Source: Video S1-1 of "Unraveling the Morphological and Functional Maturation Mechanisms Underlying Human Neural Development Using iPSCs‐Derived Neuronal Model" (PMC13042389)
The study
The authors make human induced pluripotent stem cells (hiPSCs) from urine-derived epithelial cells of healthy donors, culture them with a mixture of small molecules and proteins (SMP) meant to turn them into neurons, and study how the cells' shape and electrical function develop.

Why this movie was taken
It is the vehicle control for a companion movie of SMP-treated cells. The hiPSCs were plated in neurobasal/B-27 medium containing 0.1% DMSO, without the SMP mixture, and filmed with an automated microscope at 37 °C and 5% CO₂. Single greyscale panel, unstained cells, no fluorescent marker; related still images in the paper are phase-contrast. The legend states one image every 3 min for 4 h. The printed clock (hours:minutes:seconds) reads 00:40:00 in the first usable frame and 04:01:00 in the last. Scale bar 50 µm. The frames carry no treatment label; the identification comes from the file name.

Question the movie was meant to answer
Does the shape of hiPSCs change during the first hours in vehicle medium, and if so, how and in which cells?

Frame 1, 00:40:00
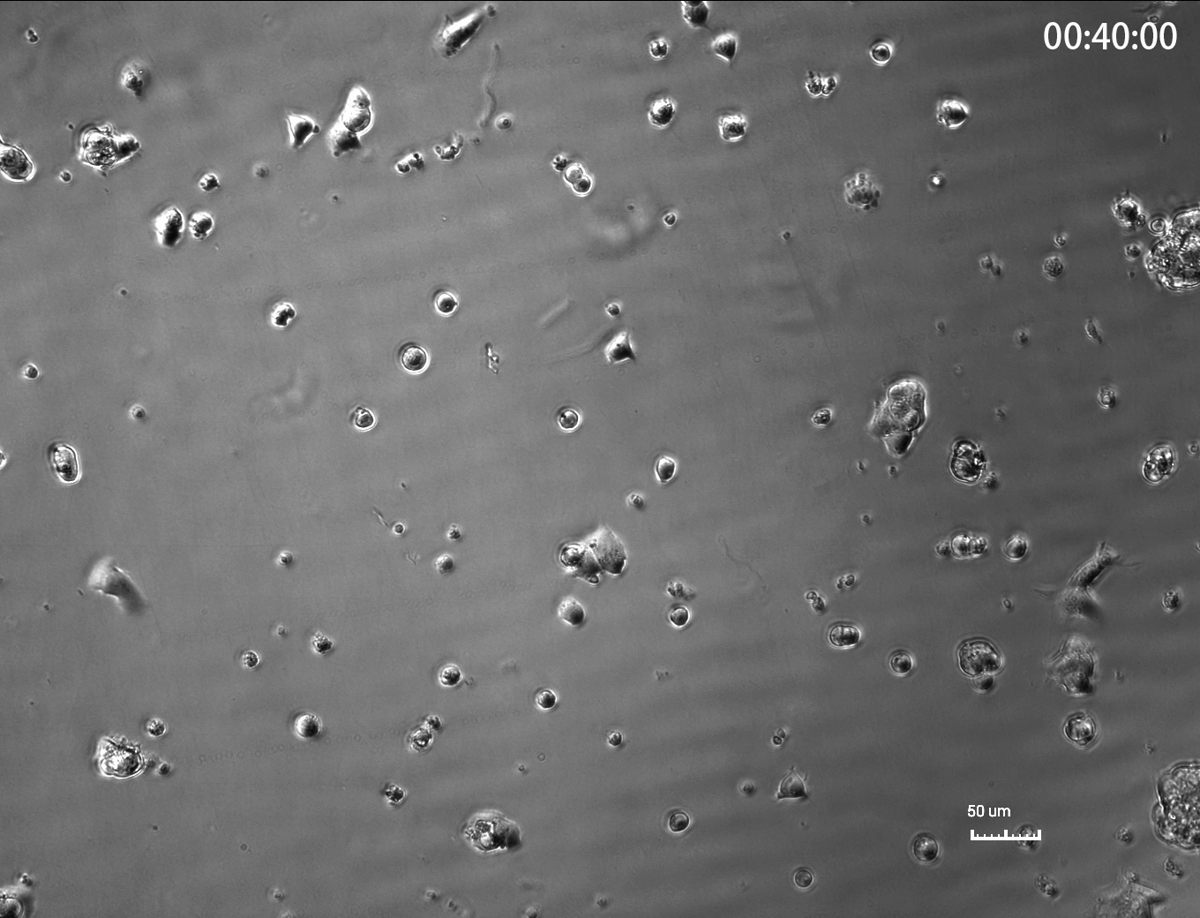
The system is a sparse culture of human iPSCs, settling as single cells and small clusters in neurobasal/B-27 with 0.1% DMSO. In pluripotent cultures generally, E-cadherin joins neighbours into compact epithelial colonies, while integrins grip the matrix so that actin-driven protrusions can flatten each cell. Dissociation breaks these contacts, and from other work, isolated hiPSCs often respond with Rho/ROCK-driven actomyosin contraction, blebbing and death. The movie asks what shape changes the cells make without the SMP mixture, giving the baseline against which any SMP-induced, neuron-like change must be judged.

At 40 min on the clock, most cells are still poorly spread: the isolated ones are round and phase-bright at their edges, as expected for thick cells with little adhesion. A minority already differ. Several single cells are triangular or elongated with pointed corners, and a few toward the right edge have flat, ragged margins, suggesting anchorage and early spreading. Clusters hold several cells pressed together, probably through retained or re-formed cadherin contacts. Other bodies are small, knobbly or granular, likely blebbing or dying cells and fragments, though one frame cannot separate reversible blebbing from apoptosis. Pointed corners alone are not evidence of neuronal identity; they can simply mark adhesion sites.

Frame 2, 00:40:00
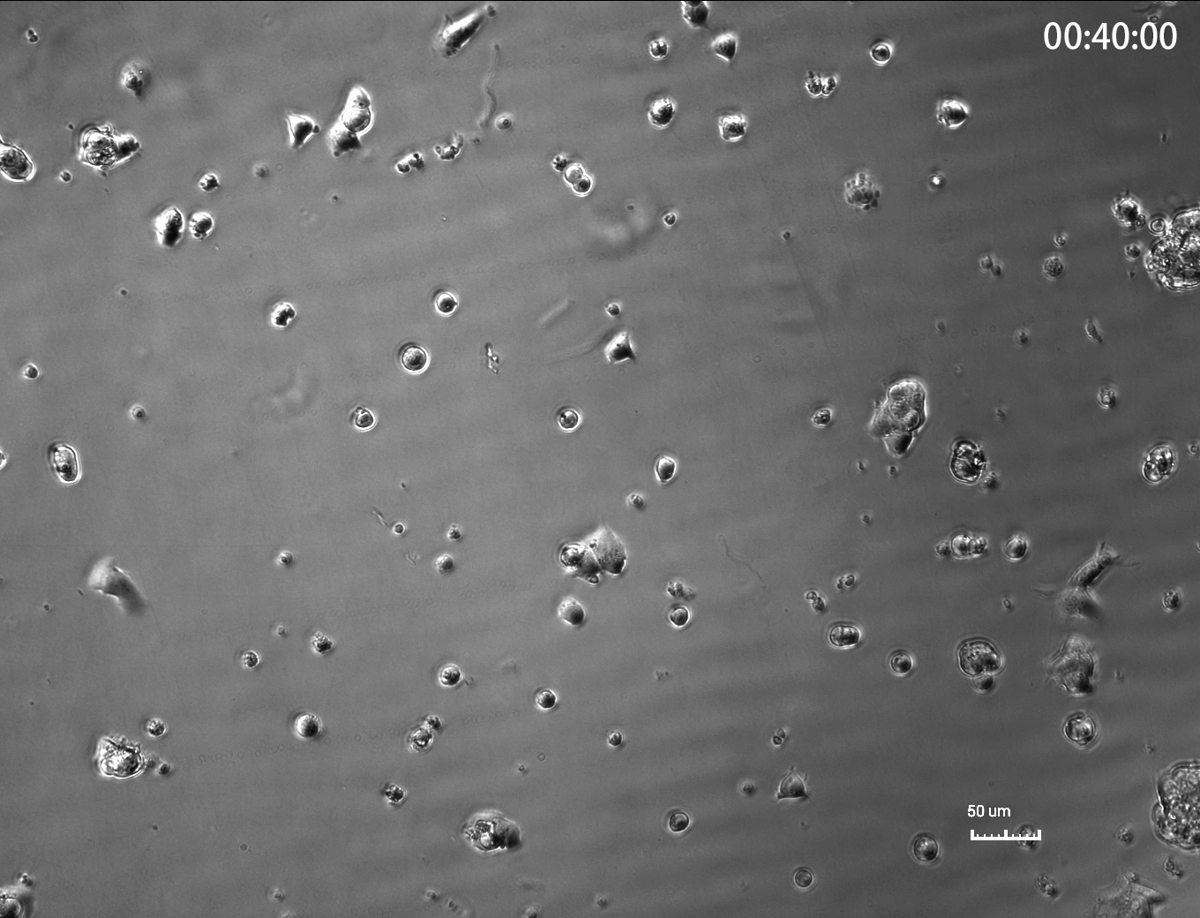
The cells have not visibly changed, and the printed clock has not advanced, so this is effectively the same moment. The stillness says nothing about how motile, contractile or adherent the cells are.

The unchanged view does sharpen the starting state. Within one small central cluster, a rounded cell sits against a broader, fan-shaped neighbour, so cells in contact can differ in how far they have spread; local adhesion and recovery from plating probably matter as well as cell-cell contact. The triangular single cell above it has a faint, thin streak leading away from one side. This could be a thin process, a retraction fibre or out-of-focus material, and only later growth or withdrawal could tell these apart. It should not be counted as a neurite in this vehicle control.

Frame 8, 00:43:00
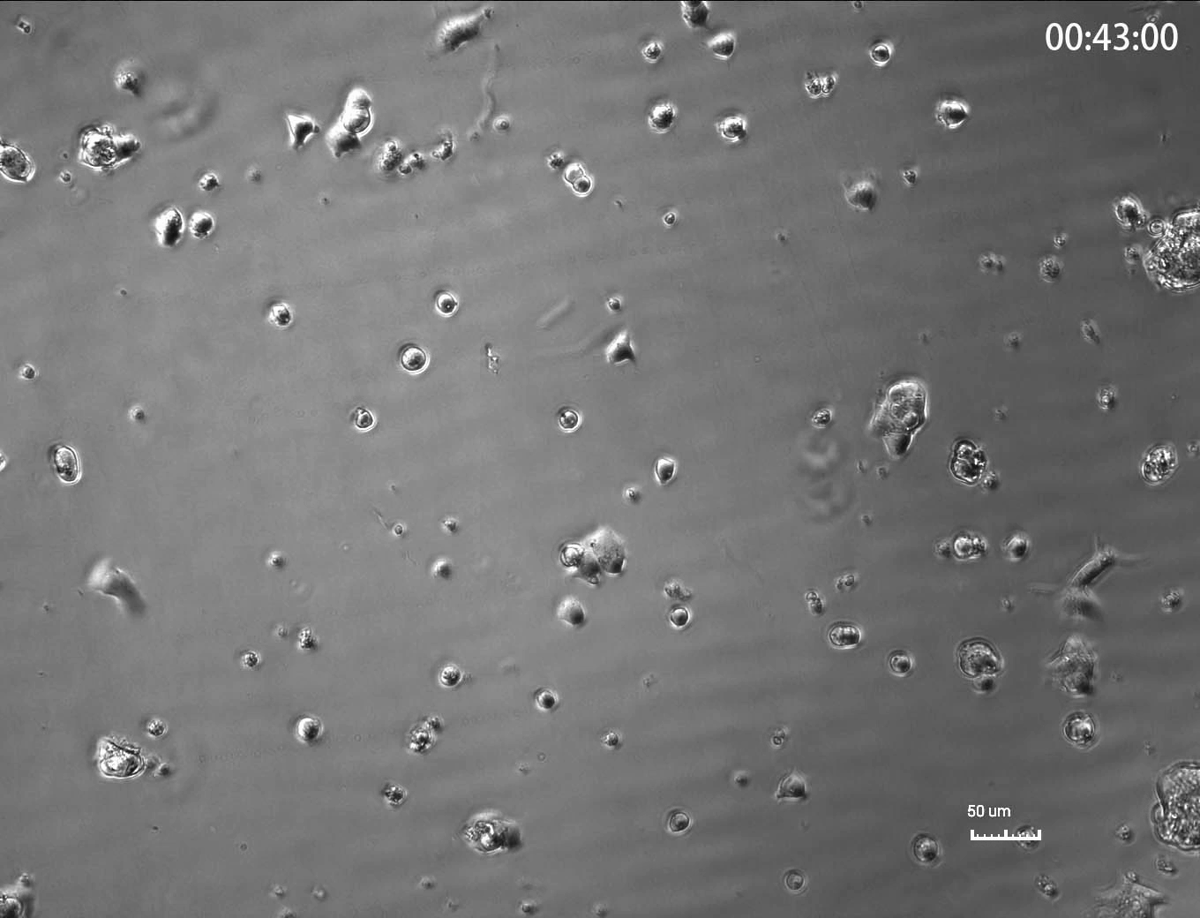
The culture now separates into anchored cells and loosely held ones. Over three minutes the triangular cells, the central cluster and the larger colonies keep their positions and outlines, as expected if integrin contacts already hold them. Many small, granular bodies shift by a few micrometres or more, so they are probably weakly attached or loose, carried by medium movement rather than crawling. One knobbly body now sits beside the small fragments near the upper-left cluster, where there was none before; it most likely drifted or settled there, since growth on this scale within three minutes is implausible.

Shape change is limited to a few cells. One isolated round cell loses its notched outline and looks smoother, which fits bleb retraction by cortical actomyosin, though it may simply have rolled. The elongated cell at the top edge looks less bright and slightly flatter, possibly spreading, but a focus shift could do the same. The streak beside the triangular cell persists without clear extension, so it gives no evidence of process outgrowth.

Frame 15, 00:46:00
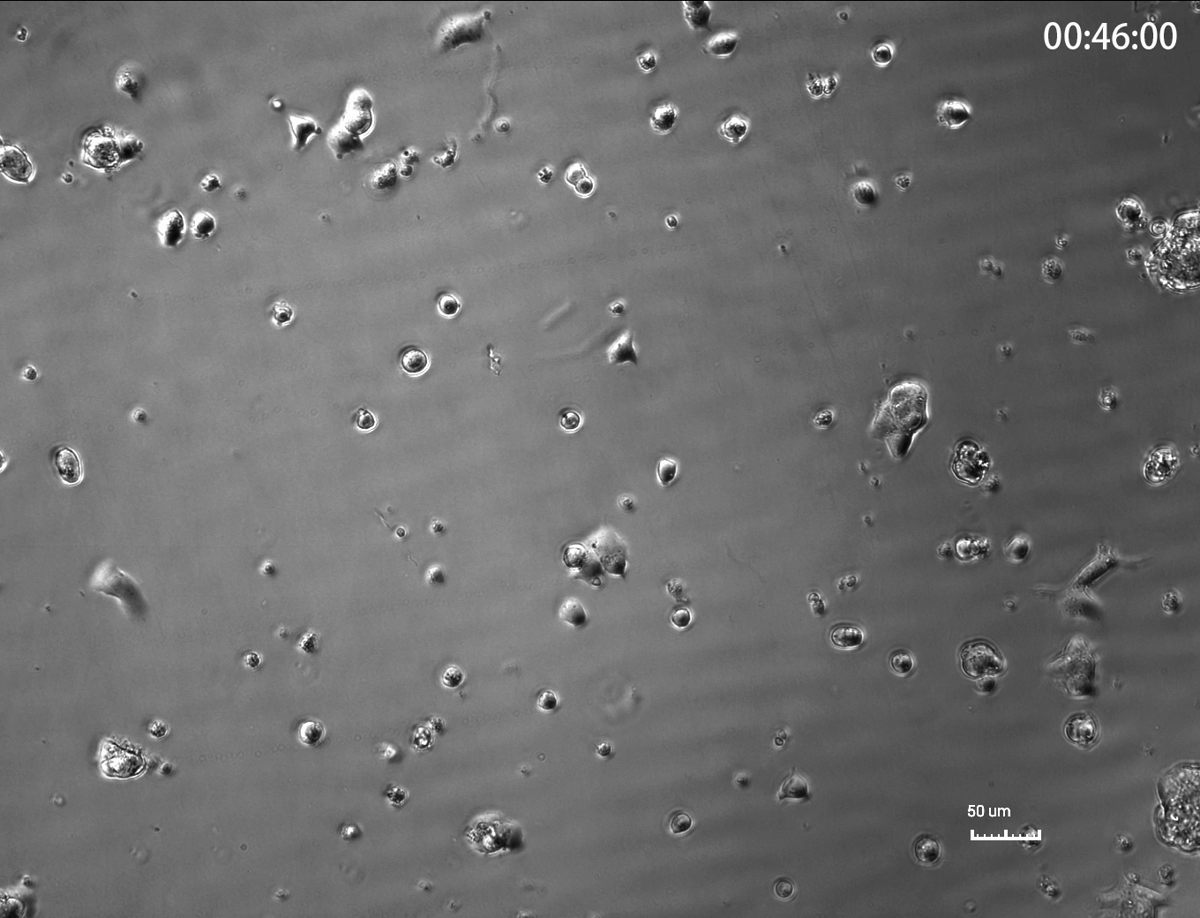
Cells that already grip the substrate are now remodelling their edges while staying in place. Near the top edge, a blunt, wedge-shaped single cell becomes a longer oval, and right of centre a cell with a broad, hazy margin becomes more compact. The first fits early polarisation or spreading; the second fits actomyosin pulling back a weakly attached margin, though tilting or a focus change could mimic either. In the colony below that cell, the lower tip looks more pointed and the internal boundaries less distinct, perhaps as the cells pull on one another and flatten together.

One isolated round cell, left of centre, now has a knobbly rim around a dark centre, suggesting blebbing or rolling; its fate is open. Loose bodies keep drifting: the granular group beside the bright upper cluster rearranges, and a small particle appears next to the triangular cell there. The streak by the central triangular cell has not lengthened, so there is still no evidence of neurite growth.

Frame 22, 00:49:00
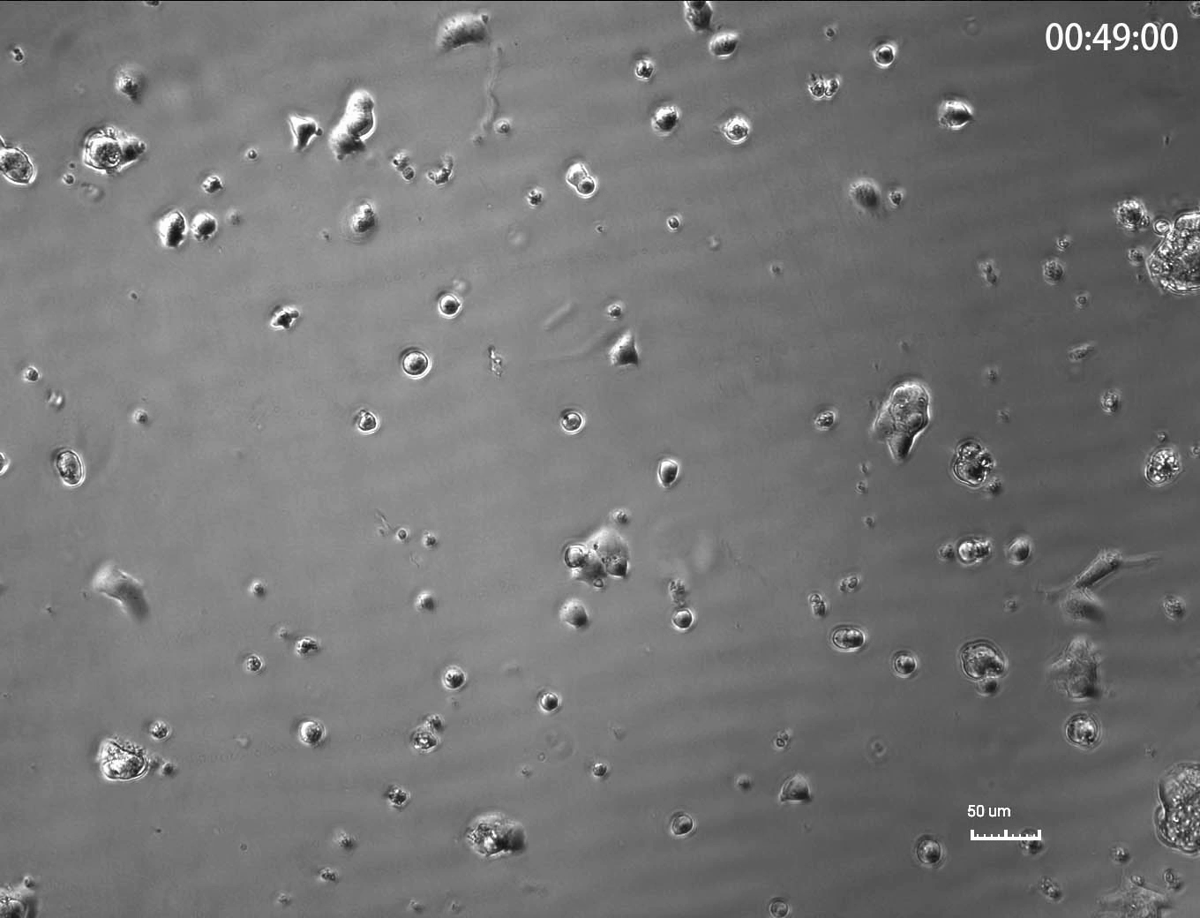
Weak anchorage now sets some cells apart from their neighbours. A cell-sized, granular body beside the bright upper cluster leaves its companions and moves about 30 µm in three minutes. Many small bodies shift the same way over shorter distances, so medium flow is carrying them; directed crawling would not give a shared direction. The particle beside the upper triangular cell has also gone, so its arrival was transient contact rather than adhesion.

One isolated cell to the left loses its round, bright-rimmed outline and becomes dark and jagged. Vigorous actomyosin blebbing or early death could explain this, as could rolling.

Near the right edge, an anchored, elongated cell changes from a forked tip to a longer, narrower projection. It is probably extending one protrusion while withdrawing others, a polarisation step that does not require neuronal fate. The central triangular cell becomes more compact, while the streak beside it again fails to lengthen. The main colonies hold their overall outlines.

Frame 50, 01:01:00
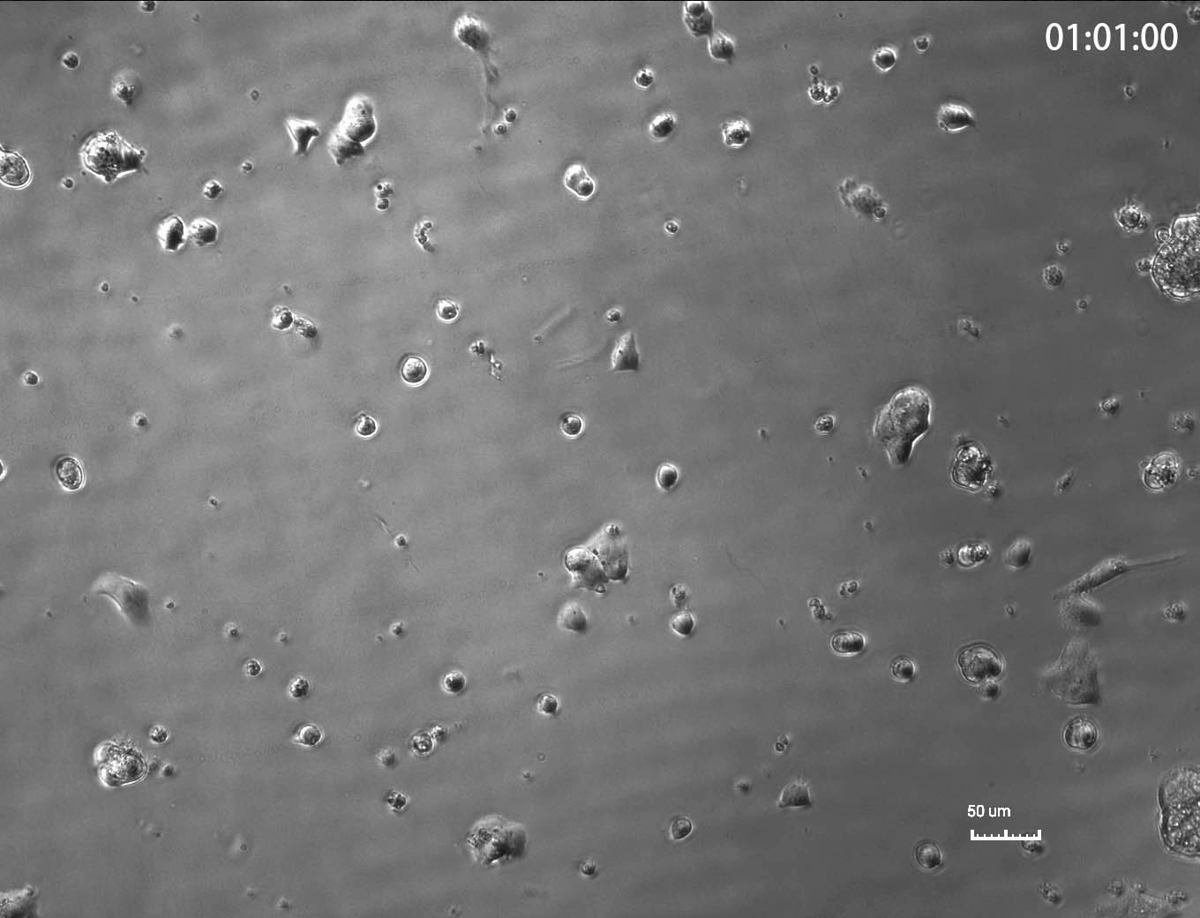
Anchored cells now extend processes that are built and withdrawn within minutes, while loose ones mostly drift and lodge. Near the right edge, the spindle cell lengthens its leading process at about 1.3 µm/min, to roughly 40 µm. Its opposite process grows until 00:58, then pulls back about 15 µm by 01:01, so one end is winning, probably as adhesions at the other let go. The flat cell below broadens into a fan, probably through actin-driven lamellipodial spreading on new integrin contacts, and the central cluster becomes a clearer sheet.

Near the top edge, the broad cell rounds up and from about 00:52 sends out a short process with a splayed, ragged tip. The tip advances about 15 µm in nine minutes along a strand that already lay below the cell, so this is new protrusion. The strand probably guides it; it could be matrix or a retraction fibre laid down before filming.

The drifting granular body reached the jagged isolated cell by 00:55 and has stayed beside it, showing adhesion or trapping. That jagged cell had already regained a rounder outline before contact, favouring blebbing or rolling over early death. The streak by the central triangular cell still has not lengthened.

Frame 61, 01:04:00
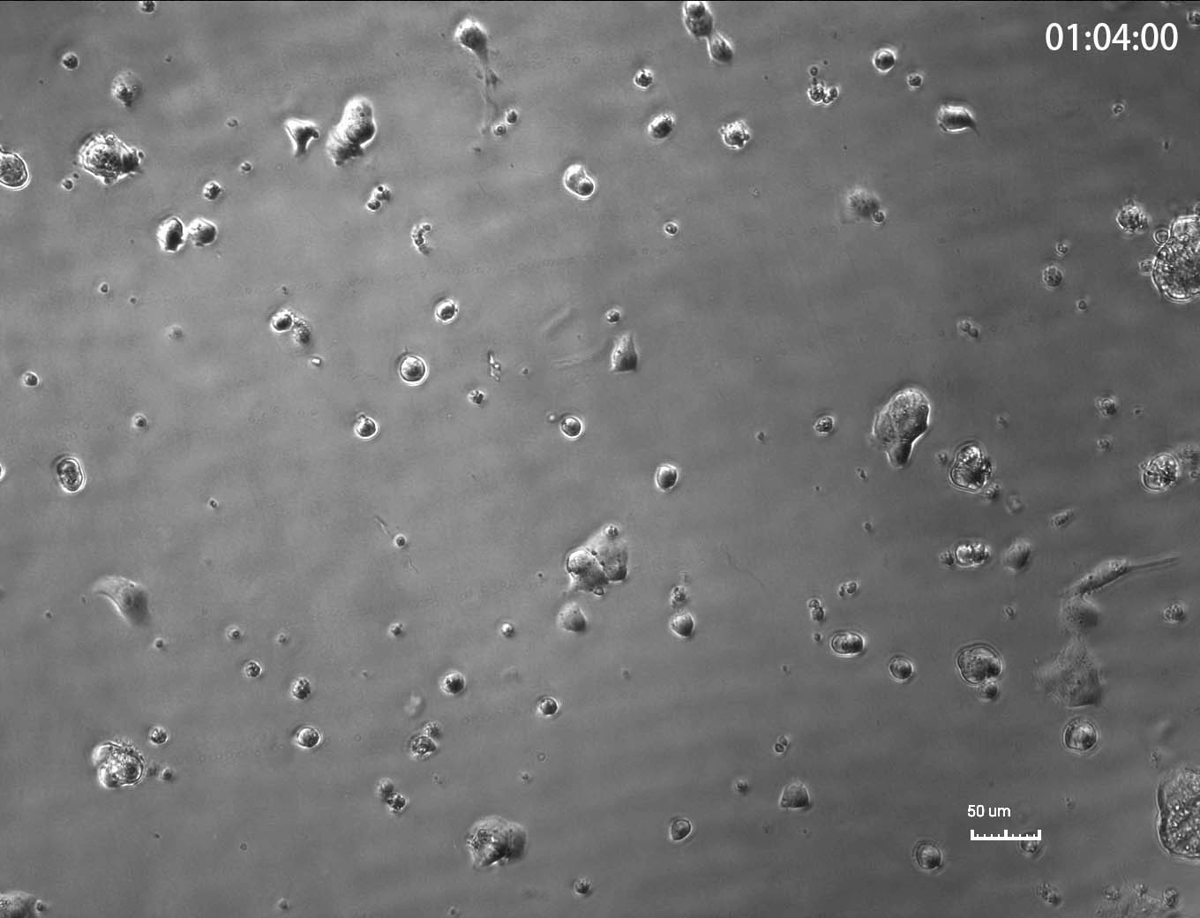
Polarisation now continues in only a few anchored cells, while most of the culture keeps its shape. Near the top edge, the rounded cell stretches into a teardrop as the neck of its new process thickens; the frayed tip advances only a few micrometres further along the older strand, leaving a process about 20 µm long. Cytoplasm is probably flowing into a protrusion that has found some adhesion. A bright cell nearer the upper right draws one corner into a sharper point, probably pulling against a local adhesion.

The knobbly mass below that cell becomes compact and hazy; rounding up or tilting out of focus fits better than spreading. The large colonies hold their outlines. The right-edge spindle keeps its long leading tip without clear extension while the remains of its opposite process shrink, so it is now polarised toward one end.

Loose fragments regroup across the field. The granular body beside the formerly jagged cell pivots but stays close, suggesting a tether or trapping rather than firm spreading contact. The central streak again fails to lengthen.

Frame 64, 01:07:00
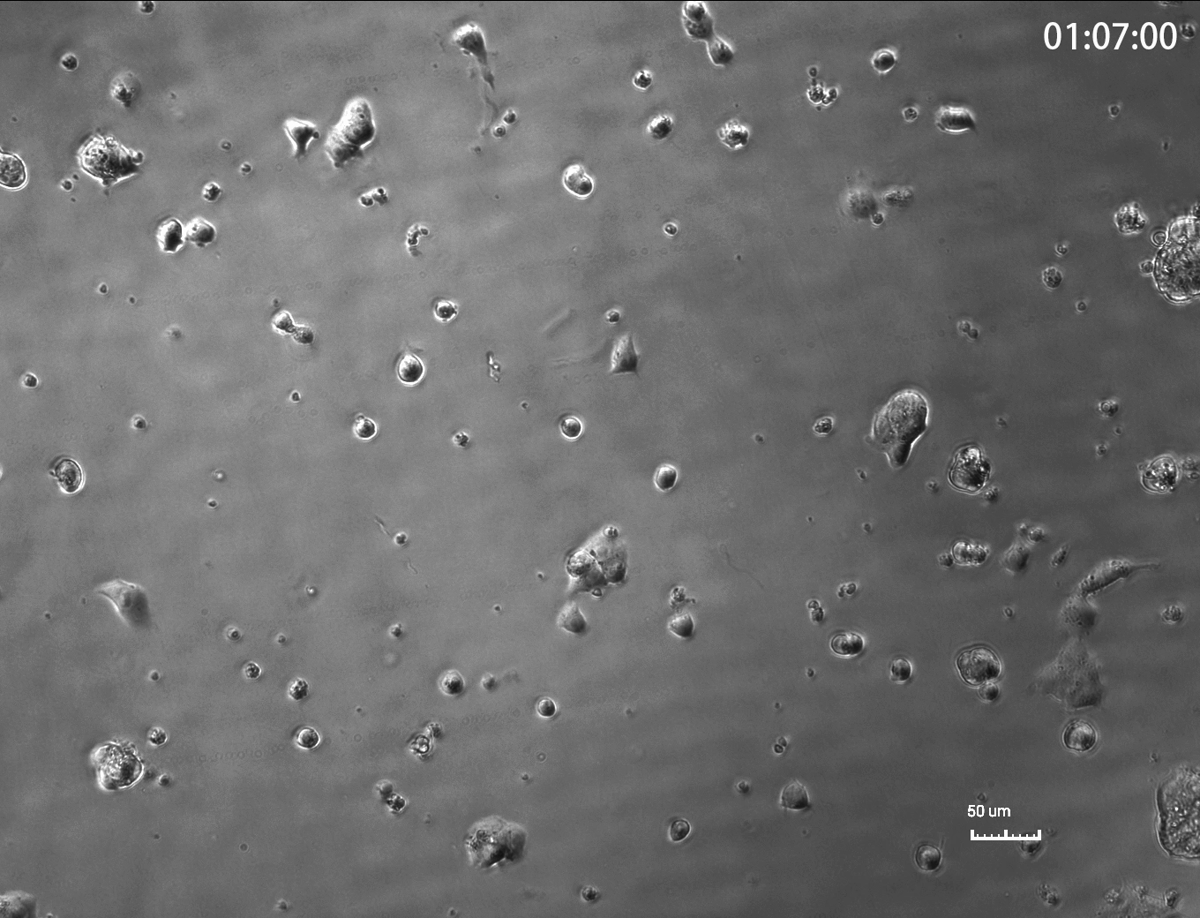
Edge attachments in this culture are being made and lost within minutes, so early polarity is still reversible. Near the right edge, the spindle cell's long leading tip shortens by roughly 10-15 µm while its body stays put, probably because a weak distal adhesion gave way and actomyosin pulled the process in. The bright cell toward the upper right likewise loses its sharp corner and becomes blunt, so the point seen at 01:04 was not a stable process.

Left of centre, an isolated round cell gains a faint, ragged fringe on one side and becomes slightly teardrop-shaped, possibly its first actin-driven protrusion. Farther left, an oval cell acquires a small knob, which could be a bleb or attached debris.

The formerly jagged cell and its granular companion now form a dumbbell with a narrow neck, strengthening the case for adhesion or a tether; division is unlikely because they met by drift. The main colonies hold their outlines, and the central streak still does not lengthen.

